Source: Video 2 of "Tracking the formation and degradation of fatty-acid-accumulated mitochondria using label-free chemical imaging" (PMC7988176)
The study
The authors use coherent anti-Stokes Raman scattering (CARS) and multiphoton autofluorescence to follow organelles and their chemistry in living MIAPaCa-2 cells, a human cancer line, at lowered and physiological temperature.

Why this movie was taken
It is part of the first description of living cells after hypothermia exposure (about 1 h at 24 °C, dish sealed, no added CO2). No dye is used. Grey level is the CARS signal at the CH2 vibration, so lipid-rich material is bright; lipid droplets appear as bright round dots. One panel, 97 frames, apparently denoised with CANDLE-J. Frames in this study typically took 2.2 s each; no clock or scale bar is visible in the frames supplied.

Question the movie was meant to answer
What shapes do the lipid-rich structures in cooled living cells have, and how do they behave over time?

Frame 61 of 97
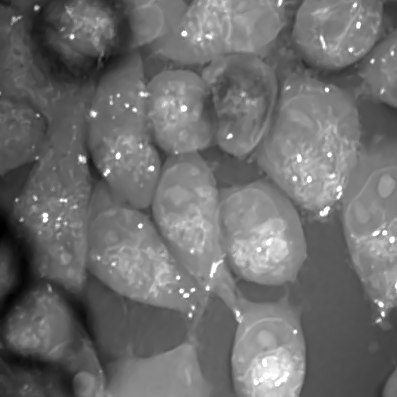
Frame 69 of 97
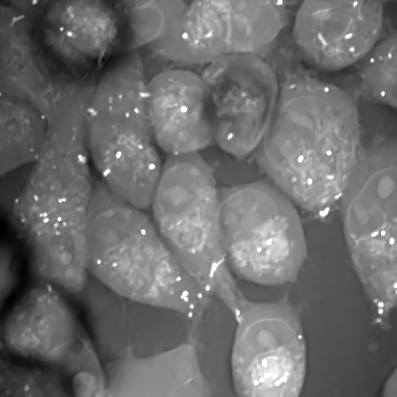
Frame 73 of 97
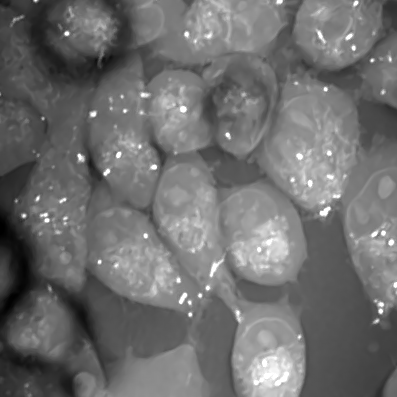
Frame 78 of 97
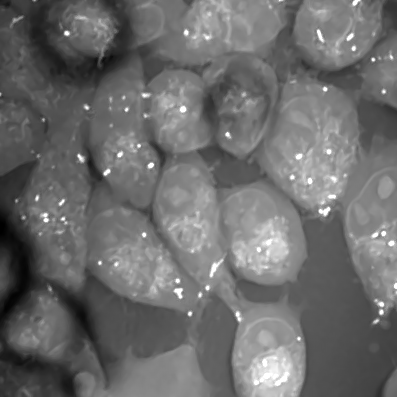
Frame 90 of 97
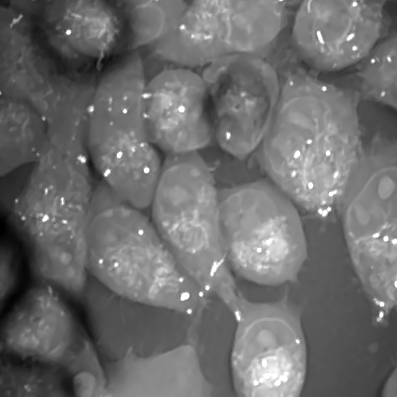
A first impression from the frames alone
One droplet shuttles repeatedly along nearly the same short oblique path. Seen: the droplet rests, slides away from the organelle mass (about frames 53-64), returns (66-73), rests until about 77, then goes out again by about 83. The out, back and out legs lie close to one line, and a milder excursion may occur at about frames 20-28. The notes record only the first run and its reversal. Faint curved lines cross this smooth region and seem to pass near the droplet. Established: opposing motors can move a droplet both ways on one microtubule, and elastic tethers give pull-and-recoil. Inference: returning to the same line favours a fixed track, nuclear-envelope groove or elastic tether over free jostling. A repeated shuttle may help separate motor traffic from a single recoil event.

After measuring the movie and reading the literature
Fat droplet shuttles along one short line
In a chilled cancer cell, one fat droplet slid out, back and out again along nearly the same 2-micrometre line near the nucleus; ordinary two-way transport is the likeliest cause but was not tested.

The cause could not be tested: the movie has no microtubule or nuclear-envelope label, no drug, and a frame only every two seconds or so. What follows is firm about one droplet's motion and inferential about mechanism.

Lipid droplets commonly carry motors of both directions and reverse on microtubules (established). Here, one droplet near the nucleus of a chilled MIAPaCa-2 cell leaves its resting place at frame 53, moves 11.4 px by frame 64, returns 11.8 px by frame 73, rests, and goes out 8.5 px by frame 83. All three legs are nearly straight and aligned; weaker excursions at 20-30 and 41-44 share the direction. The original movie gives the same track, and drift, shared cell motion and swapped identities are excluded. Legs are about 2 um and speeds about 0.1-0.15 um/s with my scale-bar reading.

'The same line' is true for out and back, less so for the second run, which lies about 2 px aside in the image and up to 1.7 px aside relative to the nucleus. The path tightens when nuclear movement is removed, but removing a linear drift does the same. A nucleus-fixed track is therefore permitted, not shown.

Matched random walks rarely give such aligned legs (about 0.1% or less), though the measures were chosen after seeing the track. Against this, randomly rotating the droplet's own legs gives as elongated a path in a quarter of cases. The return is fastest mid-leg, unlike simple recoil. The organelle cone below follows by under a tenth of the movement, in two of four patches, more weakly in raw data. Whether the path follows the faint lines is undecided: neighbouring parallel paths score as high.

Reversal is not special to this droplet: 6 of 40 long tracks in the field, this one included, make at least three legs of 5 px. Straight, narrow retracing as clear as this was met in 1 of 40. The three rewarming movies give 0 of 8, too few to judge.

The paper shows the droplet in a still outside its boxed region and reports no path or speed; all five main figures were viewed. The nearest paper opened describes frequent bidirectional droplet runs at similar speeds; another describes rest and straight runs. What remains new is a single example in a cooled cell.

I commit to ordinary two-way motor transport at about 65%. Labelled microtubules and envelope, faster imaging and nocodazole would decide.

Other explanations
1. Elastic tether or stalk to the organelle mass (about 13%). For: a faint cone points at the droplet in frames 58-66; one patch beside it moves with the droplet, r 0.49 with a fixed mask, and another r 0.41. Against: gain only 0.07-0.075; r 0.18 and -0.02 in two other patches; 0.22 and 0.24 in the original data for the two positive ones; return steps are fastest mid-leg (1.2, 1.4, 1.5, 3.2, 2.6, 1.4, 0.1 px), unlike simple recoil. A motor pulling on a tether is not excluded. 
2. Nuclear-envelope groove or nucleus-cell-edge corridor as main constraint (about 10%; can coexist with motors). For: return and first leg agree within 0.44 px in the nuclear frame; sideways shift follows the nucleus, r 0.89. Against: r 0.38 after linear detrending, and detrending alone tightens the path as well (0.60 px). Overlap with the faint curved lines is inconclusive: ridge strength on the path 0.62, but 0.68 and 0.84 at parallel lines 4 and 6 px away, with 0.62-0.95 on the visible line. 
3. Confined isotropic jostling (about 10%): disfavoured by a check, not by a check. 
4. Cell, stage, focus, denoising or tracking artefact (about 2%): checks.

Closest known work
Nearest: PMC3815211 (opened), Huh-7 droplets by CARS, two-photon and DIC: frequent bidirectional runs measured relative to the nucleus centre, similar speeds. Differs: cell type, temperature, no single droplet followed along a retraced line in the passages read. PMC10582609 (opened): starved-cell droplets alternate between rest and runs along straight microtubules, speeds near 0.04 and 0.14 um/s. Differs: label and starvation. PMC10662051 (abstract only): vesicles with both motors reverse without regulators. PMC9527339 (opened): my words had no match, so not used as evidence. Left as new: only this one example in a cooled MIAPaCa-2 cell.

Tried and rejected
Drift, brightness, denoising, shared motion, identity swaps: measured and excluded. Nucleus-fixed track: attractive at first, largely explained by slow drift. Coupling to the organelle cone: weak, patch-dependent, weaker in raw data. Overlap with faint lines: my first by-eye 'no overlap' is withdrawn; measured, it is inconclusive. My earlier doubt about swaps in the other reversing tracks is also withdrawn: their nearest neighbours stay at least 8.9 px away, against a 4.5 px link limit. Clean repeat in rewarming movies: none; one of 8 tracks made 4 legs, two of them straight, but aspect 1.2.

